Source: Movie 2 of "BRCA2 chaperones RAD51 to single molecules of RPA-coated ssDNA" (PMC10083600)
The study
The authors image purified human DNA repair proteins on single DNA molecules, to study how RAD51 filaments assemble on single-stranded DNA (ssDNA) and how the ssDNA-binding protein RPA and the tumour suppressor BRCA2 affect this. There are no cells.

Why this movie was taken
It is the condition without RPA, to be compared with a matching movie with RPA. One engineered lambda phage DNA molecule is attached by both ends to a coated glass surface in a flow cell. It has an ssDNA gap of 8,155 nucleotides flanked by double-stranded arms of 21,080 and 24,590 base pairs. Red is SYTOX Orange, a dye specific for double-stranded DNA, used to view the molecule at the start; the ssDNA gap is the unstained stretch between the red arms. Green is fluorescein-labelled RAD51 (100 nM in the methods), injected in binding buffer that also releases the dye. Single-panel TIRF microscopy; the printed clock runs from 0 to 384 s over 33 frames (about 12 s apart if evenly spaced). No scale bar is visible in the frames supplied.

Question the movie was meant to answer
Without RPA, where along the DNA molecule does RAD51 signal appear, if at all, and how does it change over time?

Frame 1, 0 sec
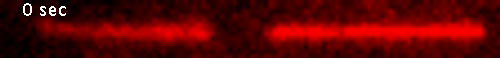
This is a reconstituted piece of homologous recombination: one DNA molecule, held by both ends, that carries a long ssDNA gap like the tracts repair enzymes expose at damaged DNA. In cells, RPA normally coats such ssDNA first, removing its folds but also blocking access. RAD51 must then nucleate as a small cluster and grow into a helical filament that stretches the DNA and carries out homology search and strand exchange. From other work, nucleation is the slow step, BRCA2 helps RAD51 load on RPA-coated ssDNA, and RAD51 can also bind duplex DNA. Leaving RPA out asks whether RAD51 prefers the bare gap, the duplex arms or their junctions, and whether it spreads once bound.

At 0 s the molecule is intact and still in its dye-stained state. SYTOX Orange marks two duplex arms, the shorter probably the 21,080-bp arm, and the ssDNA between them takes up no dye above background. The gap spans roughly one-eighth of the molecule's length, less per nucleotide than the arms span per base pair, so the bare strand is probably coiled or locally folded under modest tension. No RAD51 fluorescence is visible on gap or arms, giving a clean baseline. The shorter arm's fainter outer end probably reflects uneven illumination or height above the surface, not missing duplex.

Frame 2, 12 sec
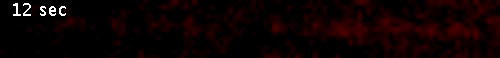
The duplex arms have shed almost all their SYTOX Orange within 12 s, as expected if RAD51 binding buffer is now replacing the staining solution. Mg²⁺ and other ions in such buffers weaken the cationic dye's hold on the helix, and flow probably carries released dye away before it can rebind. A faint, patchy trace along the longer arm suggests that this duplex is still stretched in place, so the signal loss reads as dye release rather than breakage, although the shorter arm is now barely distinguishable from background. Because intercalated dye lengthens DNA, its departure probably shortens the arms and, with both ends held, pulls the gap slightly tighter; this can't be measured here.

No RAD51 fluorescence stands above background on the gap or arms. The protein may only just be arriving, or no cluster large enough to detect may have nucleated yet; one frame can't separate these.

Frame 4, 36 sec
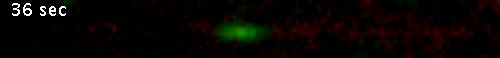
RAD51 is assembling on the bare ssDNA and not detectably on the duplex arms. Fluorescent RAD51 first appears at 24 s as a faint, blurred band that already spans most of the original unstained gap at a roughly even level. By 36 s its middle has about doubled in brightness, while the ends next to the two junctions gain little. Loading along nearly the whole gap at first detection suggests that many nuclei form along the strand within seconds, with no front starting at a junction. A single nucleus spreading across in under 12 s isn't strictly excluded, because individual clusters are unresolved.

With no RPA to displace, RAD51 probably finds thousands of open nucleotides, so slow nucleation at any one site still gives fast loading overall. Such quick onset suggests that the protein was only just arriving at 12 s. The band hasn't lengthened, so filament-driven stretching isn't evident yet; the brighter middle could reflect denser loading, remaining coils or optical blur.

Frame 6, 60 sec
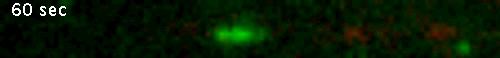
RAD51 keeps loading within the ssDNA gap. Its signal above local background grows by roughly two-thirds from 36 to 60 s, most of it by 48 s. The gain is large in the middle and next to the shorter arm, where the band roughly doubles or more, while the end toward the longer arm stays at less than half the brightness of the middle. The band's outer limits stay close to the original gap, so RAD51 is probably filling bare stretches between existing clusters rather than growing past the junctions. The smaller gain from 48 to 60 s spans only one frame interval and needn't mean that assembly is easing. The dimmer end may hold fewer nuclei or more folded strand; blur hides individual clusters.

Background RAD51 fluorescence also rises, consistent with free protein reaching its working concentration and some sticking to the glass. The band gains much more than this haze, so the increase reports RAD51 on the strand. Neither duplex arm shows a continuous RAD51 signal. A compact spot appears at 60 s near the longer arm but off the DNA's axis, so it is probably surface-bound protein. Filament-driven stretching is still not evident.

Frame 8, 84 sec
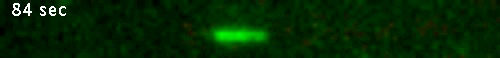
RAD51 is filling in the ssDNA gap, now mainly at the end that lagged. By 72 s the band is clearly brighter, with signal above background up by about a quarter from 60 s, and the dim end toward the longer arm gains most. By 84 s that end has risen to roughly 70% of the rest of the band, so it is catching up but isn't yet level. RAD51 there probably nucleated later or had more folded strand to open, and clusters may now be growing toward one another. Sharper focus than at 60 s may contribute.

The band looks slightly narrower across the DNA at 84 s. RAD51 could be stiffening the flexible strand and damping its sideways motion, but the difference is small enough to be focus. The band's outer limits still match the gap, so RAD51 hasn't visibly lengthened the strand.

Both duplex arms remain without continuous RAD51 signal despite rising background, so RAD51's preference for ssDNA holds. The off-axis spot fades by 84 s, consistent with transient surface binding or bleaching, and the last traces of SYTOX Orange are almost gone.

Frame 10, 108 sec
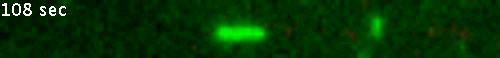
RAD51 finishes filling the lagging end of the gap. From 84 to 96 s the part toward the longer arm rises from about 70% to nearly the level of the rest of the band, and by 108 s the signal is close to even from junction to junction. The part that was already bright gains little. RAD51 is probably occupying the last sizeable bare stretches between clusters, although near-saturated display could hide remaining gaps or continued loading, and even signal can't prove a gap-free filament. The band's outer limits are unchanged, so the movie still shows no filament-driven stretching. With both DNA ends held, the gap could lengthen only if the arms gave up extension.

A new RAD51 focus appears beside the longer arm at 96 s, clearly off the DNA axis. By 108 s it is brighter and elongated across the axis, with its lower end reaching the arm's line. It could be a mobile aggregate, neighbouring surface-bound clusters or RAD51 on a stray DNA fragment. Nucleation on the duplex is less likely but can't be excluded; a focus that persisted on the axis and spread along the arm would support it.

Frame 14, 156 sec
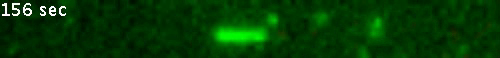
RAD51 loading on the gap has nearly levelled off. From 108 to 156 s the band stays bright from junction to junction, with small dips that come and go, as expected if most of the ssDNA is now occupied. Near-saturated display could still hide slow filling or exchange of subunits. The band's end toward the longer arm may lie very slightly farther out than at 108 s, which would fit modest filament stretching, but the change is close to the blur limit.

The duplex arms still carry no continuous RAD51. The focus beside the longer arm stays put, dims somewhat and doesn't spread along the arm, while the gap band shifts slightly sideways independently of it. That favours glass-bound protein over a mobile aggregate or duplex nucleation. Two more off-axis foci, one from 120 s and one beside the longer-arm junction at 156 s, are probably also surface-bound RAD51; the junction focus is too new to judge.

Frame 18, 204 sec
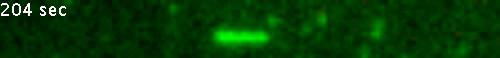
RAD51 on the gap has reached a near-steady state. The band stays bright from junction to junction between 156 and 204 s, with no lasting gain or bare stretch, as expected if most ssDNA sites are occupied and any RAD51 loss is small or matched by rebinding. Its slightly thinner look at 204 s is within the flicker caused by focus and motion. The end toward the longer arm gains nothing clear beyond blur, so the possible stretching noted at 156 s gets no further support.

The whole band swings sideways at 180 s and returns by 192 s, so the filament is still suspended between its tethered arms. The focus beside the longer-arm junction doesn't follow this swing and dims by 204 s, which now favours glass-bound RAD51 over protein on the DNA. At 180 s a new focus does lie on the line of the longer arm, a short way from the junction, and could have been RAD51 on duplex. It stays behind when the band swings back at 192 s and weakens without spreading, so it too is probably on the glass. Neither arm gains continuous signal, so RAD51 shows no detectable spread from the filled gap into duplex.

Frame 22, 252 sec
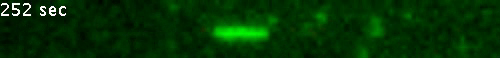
RAD51 on the gap holds its near-steady state: from 204 to 252 s the filament-covered ssDNA gains no lasting brightness and shows no persistent bare stretch. Background RAD51 fluorescence, which had risen until about 180–192 s, now ebbs slightly. Free protein may be starting to fall, or bleaching or focus may be responsible; either way the ssDNA is probably still close to fully occupied. Near-saturated display could hide slow exchange or a modest loss. At 228 s the band looks broader, dimmer and slightly tilted, then recovers by 240 s; blur or brief motion fits better than RAD51 loss and reloading.

The band's end toward the longer arm shifts only within flicker, so filament-driven stretching remains undetected.

The junction focus persists at 252 s, still off the DNA axis, as do most foci beside the longer arm, including one from 216 s. None spreads into a line along the duplex, which continues to favour surface-bound protein. RAD51 therefore stays confined to the gap, with no sign that a filled filament crosses either junction.

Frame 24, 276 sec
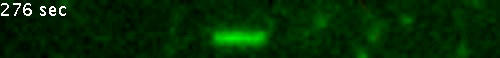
RAD51 on the ssDNA gap stays in its near-steady state from 252 to 276 s, with the filament-covered strand continuous between the junctions. It looks slightly dimmer by 276 s, but several off-axis foci weaken too, so a small focus change or bleaching fits better than RAD51 leaving the ssDNA. Momentary unevenness at 264 s smooths out by 276 s and doesn't mark a lasting bare stretch. The end toward the longer arm draws back by no more than earlier flicker, so neither stretching nor contraction is supported.

The RAD51 band moves sideways, but the neighbouring foci move the same way by a similar amount, so this is probably drift of the whole field rather than DNA motion.

The focus beside the longer-arm junction fades almost completely while the gap stays filled, as expected for RAD51 released from the glass or bleached, not a filament growing into duplex. Both arms still lack continuous RAD51.

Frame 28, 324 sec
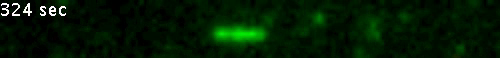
RAD51 on the ssDNA gap remains bound from 276 to 324 s: the filament-covered strand still spans junction to junction, and its length and overall brightness change by no more than earlier flicker, including a brief dimming at 288 s. A shallow dip on the shorter-arm side of the middle is barely visible at 300 and 312 s and clearest at 324 s, when it reaches about 15% below its surroundings. It could mark a boundary between filaments that nucleated separately, or local subunit loss or bleaching, but it varies too much between frames to call a bare stretch.

Background fluorescence falls by about half, perhaps because there is less free or stray RAD51, or through bleaching or a focus change. The gap doesn't fade in step with it, as expected for RAD51 held on DNA, though replacement of lost subunits would look the same.

The band and the foci beside the longer arm shift sideways by similar amounts, again indicating drift of the field. Some foci weaken while others persist off-axis without spreading, and neither duplex arm gains continuous RAD51.

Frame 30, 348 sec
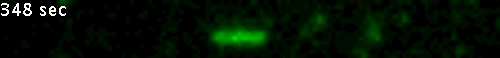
RAD51 still covers the ssDNA gap from junction to junction at 348 s, and the filament-covered strand keeps its length, so there is still no sign of stretching or of growth into duplex. The band turns dimmer and broader at 336 s, then sharpens at 348 s without fully regaining its 324 s brightness. Background and some off-axis foci also weaken, so defocus plus modest bleaching is the likelier cause. A small net loss of RAD51 can't be excluded, and would show as continued fading or a lasting bare stretch.

The dip seen up to 324 s is no longer distinct at 336 s, and a small bright point lies close to its place at 348 s. This weakens the idea of a stable boundary between separately nucleated filaments; the point is too new to call fresh loading.

The band shifts sideways slightly more than the neighbouring foci, so the suspended filament may add a little motion to field drift. Neither arm gains continuous RAD51.

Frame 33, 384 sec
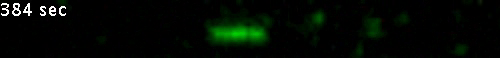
RAD51 still occupies the ssDNA gap from junction to junction when the movie ends at 384 s, and the strand keeps its length. The band recovers briefly at 360 s, then ends slightly dimmer than at 348 s and about a fifth below its 108–192 s plateau, measured above background. Bleaching or focus could explain this, but so could slow net RAD51 loss. In other work, human RAD51 left ssDNA at about 0.0015 per second with Mg²⁺ and ATP (PMC5881629), enough to remove about a quarter in 200 s without rebinding. Background has meanwhile dropped to the display floor, so any fall in free RAD51 would limit rebinding.

The bright point near the middle doesn't persist as a separate spot, so it wasn't lasting new loading. A dip on the longer-arm side of the middle is faint at 360 s and deepens through 372 to 384 s, at a different place from the earlier dip. It could be local RAD51 loss or a filament boundary, and the signal there doesn't reach background.

Foci beside the longer arm don't spread, and neither arm gains continuous RAD51. Without RPA, then, RAD51 loads quickly along bare ssDNA, fills most of the gap within about 100 s, and shows no detectable spread into duplex.

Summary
RAD51 forms helical filaments on ssDNA by nucleating as small clusters that then grow. Here it meets a bare ssDNA gap between duplex arms, with no RPA to displace. At 0 s SYTOX Orange marks both arms and no RAD51 is visible. The dye is mostly gone by 12 s. RAD51 appears in the gap at 24 s, already as a faint band along most of it, and the band's middle about doubles by 36 s. That pattern suggests many nuclei rather than one spreading front, though single clusters are unresolved. The end toward the longer arm lags at 48–60 s, is still dimmer at 84 s and nearly level by 96–108 s. Signal is flat from 108 to about 192 s, then drifts down by about a fifth above background by 384 s, still spanning junction to junction. RAD51 is probably near saturation at the plateau; the later decline could be bleaching, focus or slow loss. Neither arm gains a continuous signal. Scattered foci lie mostly off the DNA axis, and those that could be tested don't follow the band when it swings, so they are probably glass-bound.

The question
Without RPA, RAD51 signal appears along the ssDNA gap, from 24 s. It strengthens in place, becomes nearly even by 96–108 s, then persists to 384 s without detectable spread into duplex. The location is answered clearly: the bands at 156, 276 and 384 s lie within the unstained gap at 0 s. The time course is answered partly. Near-saturated display hides late gains and compresses losses, frames 12 s apart miss nucleation, and protein arrival time is unknown. Sparse duplex binding below detection remains possible, and the arms soon become invisible after dye loss. In the matching movie with RPA, one compact RAD51 spot appears in the gap by 80 s, doesn't spread along it and later dims. The contrast fits RPA blocking most loading, but it is one molecule per condition.

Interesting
1. The gap doesn't visibly lengthen as RAD51 fills it. At 0 s it spans roughly 0.8 times as much per nucleotide as the stained arms do per base pair, whereas RAD51 filaments are known to extend DNA about 1.5-fold over B-form (PMC7941204). Tethering, slack, incomplete coverage or the more compact ATP-bound filament state found in other work (PMC5881629) could explain this. The unchanged length is fairly sure; the cause isn't. Test: measure force and extension with optical tweezers, with junctions labelled.

2. The end toward the longer arm loads late (60 s), then catches up (96–108 s). Folded ssDNA or chance nucleation could delay it. On another gapped λ DNA, RAD51 bound largely uniformly along the gap (PMC7615647), which leans toward chance. Confidence is low, from one molecule. Test: align many molecules, reverse flow or DNA orientation, and vary tension and sequence.

3. Background peaks near 180–192 s and then falls to the display floor, yet the band keeps about four-fifths of its signal, with dips at 324 s and from 360 to 384 s in different places. If free RAD51 really falls, the filament is slow to disassemble; a rate of about 0.0015 per second reported elsewhere (PMC5881629) would fit, but bleaching would too. Confidence is low that the dips are real gaps. Test: wash out RAD51, swap in a second-colour RAD51, and compare ATP conditions with bleaching controls.

